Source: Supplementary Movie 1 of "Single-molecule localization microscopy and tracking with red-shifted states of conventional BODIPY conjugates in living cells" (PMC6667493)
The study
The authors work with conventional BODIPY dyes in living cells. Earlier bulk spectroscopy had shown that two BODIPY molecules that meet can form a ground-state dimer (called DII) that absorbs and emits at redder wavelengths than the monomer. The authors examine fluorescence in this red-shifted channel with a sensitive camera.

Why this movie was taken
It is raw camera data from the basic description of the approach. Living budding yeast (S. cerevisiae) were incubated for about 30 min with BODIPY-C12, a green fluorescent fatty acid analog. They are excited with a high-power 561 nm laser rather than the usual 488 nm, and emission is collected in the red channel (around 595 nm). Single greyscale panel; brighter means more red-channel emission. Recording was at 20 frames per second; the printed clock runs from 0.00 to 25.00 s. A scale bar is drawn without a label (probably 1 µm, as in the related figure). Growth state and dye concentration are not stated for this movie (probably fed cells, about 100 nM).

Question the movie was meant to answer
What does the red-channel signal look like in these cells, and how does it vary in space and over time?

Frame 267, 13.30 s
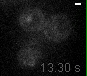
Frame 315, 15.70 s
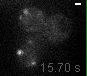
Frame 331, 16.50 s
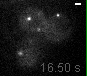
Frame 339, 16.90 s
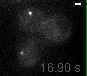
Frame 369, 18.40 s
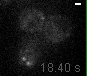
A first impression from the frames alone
An emitter appears to travel one way around a closed internal contour for about a second. Frames and notes: successive positions leave the outer edge at 15.90-16.05 s, curve round by 16.30 s, dim, follow the internal line at 16.40-16.50 s, advance about 0.9 µm by 16.75 s, pause to 16.90 s and jump back at 16.95 s. The positions lie on part of a circle about 1.9 µm across. Free diffusion on a nuclear envelope should reverse often, whereas this path mostly keeps one sense until the pause. The 16.50-16.75 s segment averages about 3.6 µm/s. Established knowledge: yeast myosin V cargo moves at a few micrometres per second, so that speed alone does not exclude active transport. Inference: chance persistence of a diffusing pair, a carrier moving along the membrane, or pairs lighting in sequence all remain possible. If one object is involved, its roughly 1 s lifetime is also exceptional, so a carrier renewing its pairs deserves a test.

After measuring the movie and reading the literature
Glowing fatty-acid spot slides along an internal membrane
In one living yeast cell a bright fatty-acid dye spot slid for about a second along a curved internal membrane, reversing on the way, which looks more like fast random sliding than one-way transport, although a quarter-second stretch was unusually steady.

Yeast take up the fatty-acid analogue BODIPY-C12 into internal membranes. When two dye molecules meet, a red spot appears. The first reader saw one spot go one way round an internal contour for about a second and asked whether it was carried.

The movement is real, but it is one event in one of three cells. The spot follows a smooth curve, fitted by a circle about 2 µm across with 45 nm scatter in frames 324-342. A neighbouring spot stays still, and the brightness is fairly steady. Relighting by separate emitters predicts 0.001 such chains, so I accept one object for frames 324-342. Joining frames 319-323 to it is less secure.

The strongest evidence against a purely random explanation comes first. Five nearly equal steps in frames 329-334, about 3.7 µm/s, are rare under diffusion even after allowing for camera blur: p 0.025 and 0.029 over the movie's 20 mobile tracks. Only this 1 of 20 does it, and I chose both statistics after seeing it. Blur predicts some agreement between successive steps, yet the other mobile tracks show little (0.05), so blur is not a clear explanation.

Against one-way transport, 9 of 23 steps go the other way, and the spot returns 0.48 µm in one frame. Run length, extent and net travel are ordinary (p 0.35, 0.10 and 0.22). One other sweep of this contour, frames 195-201, runs the opposite way, though other spots were lit beside it. Its mobility is matched or exceeded by 6 of the other 19 mobile tracks. A second emitter overlaps in frames 325-326, partly meeting the reader's refutation condition.

The source paper reports free diffusion along the ER and plots traces along this contour in what appear to be these cells; whether this event is among them is unknown. Fig. 6b shows comparable motion round mammalian lipid droplets. The spot lasts longer than the 0.4 s range of the paper's on-time plot, but four immobile chains here last as long or longer. Yeast Myo2 is quoted at 1-3 µm/s, slightly below the steady segment.

I conclude that fast lateral diffusion with chance persistence is most likely (65%). Brief transport remains possible (about 10-15%). The membrane's identity, the mechanism and one-pair versus carrier are inferred, not tested. Supplementary Movie 2 cannot decide. Faster exposures with a nuclear-envelope marker, with and without latrunculin, would.

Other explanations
1. Active transport of a carrier whose dye pairs renew (about 15%). For: 1 of 20 mobile tracks has a steady segment, movie-wide p 0.025-0.029; a scan would detect a simulated 9-step motor run 95% of the time and this track does pass it; 0.95 s lies beyond the 0.4 s axis of Fig. 2d. Against: return at f340 (about 10 µm/s) and step at f336 (about 8 µm/s) are too fast for Myo2, quoted at 1-3 µm/s, though these show only that not all the motion is motor-driven and f340 could be a handover; opposite sweep (1 event); four immobile chains last 19-28 frames, so long life needs no moving carrier.
2. Different emitters joined by linking (about 10% for f324-342; about 40% for joining f319-323, where f323 is a poor fit, sigma 3.0). For: a second emitter in f325-326; dimming at f328 and f335; elsewhere 83 of 465 frames have an emitter on this contour. Against: longest occupied run elsewhere is 9 frames (36 runs), and a relighting chain predicts 0.001 runs of 19; smooth progress f329-334; unbroken kymograph streak.
3. Membrane flow or deformation (about 8%, not tested): the static neighbour excludes whole-cell movement only.
4. Drift, focus or compression artefact (<2%): static neighbour, no repeated frames.

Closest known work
Nearest, opened: PMC6667493 (source). Same: dye, apparently the same cells, emitters diffusing along curved membranes (Fig. 1d, 4c, 6b). Differs: by the paper's own 4Dt formula this track is 0.29 µm²/s from single steps, about 4 times the mean of 0.065; direction of single tracks is not tested. New here: only one track's steady quarter-second and its reversal.
Opened in passages: PMC8656277, meiotic yeast telomeres make straight or curvilinear Myo2/actin-linked moves at about 1 µm/s, up to about 2.6; quotes 1-3 µm/s for Myo2 in mitotic cells. Same: short curvilinear runs. Differs: chromosome cargo, meiosis, slower.
Opened in passages: PMC4334513, errors in single-track MSD fits. Not opened (title and abstract only): PMC13056362, a classifier of directed versus Brownian tracks.
Seven searches gave no paper on directed motion of DII-BODIPY emitters.

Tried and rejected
Repeated frames and drift: rejected. No-blur simulation with three thresholds set on the data gave p 0.004; replaced by the blur-corrected movie-wide tests, p 0.025 and 0.029. 2D drift scan (p 0.088 in track, 0.49 movie-wide) set aside because curvature inflates its scatter. Exponential on-time extrapolation (0.07 tracks of 19+ frames expected in the movie, 6 found) fails because long immobile chains break it. My first report said this spot diffuses ten times faster than the paper's mean; that compared 1D with 2D values, and the like-for-like ratio is about 4.

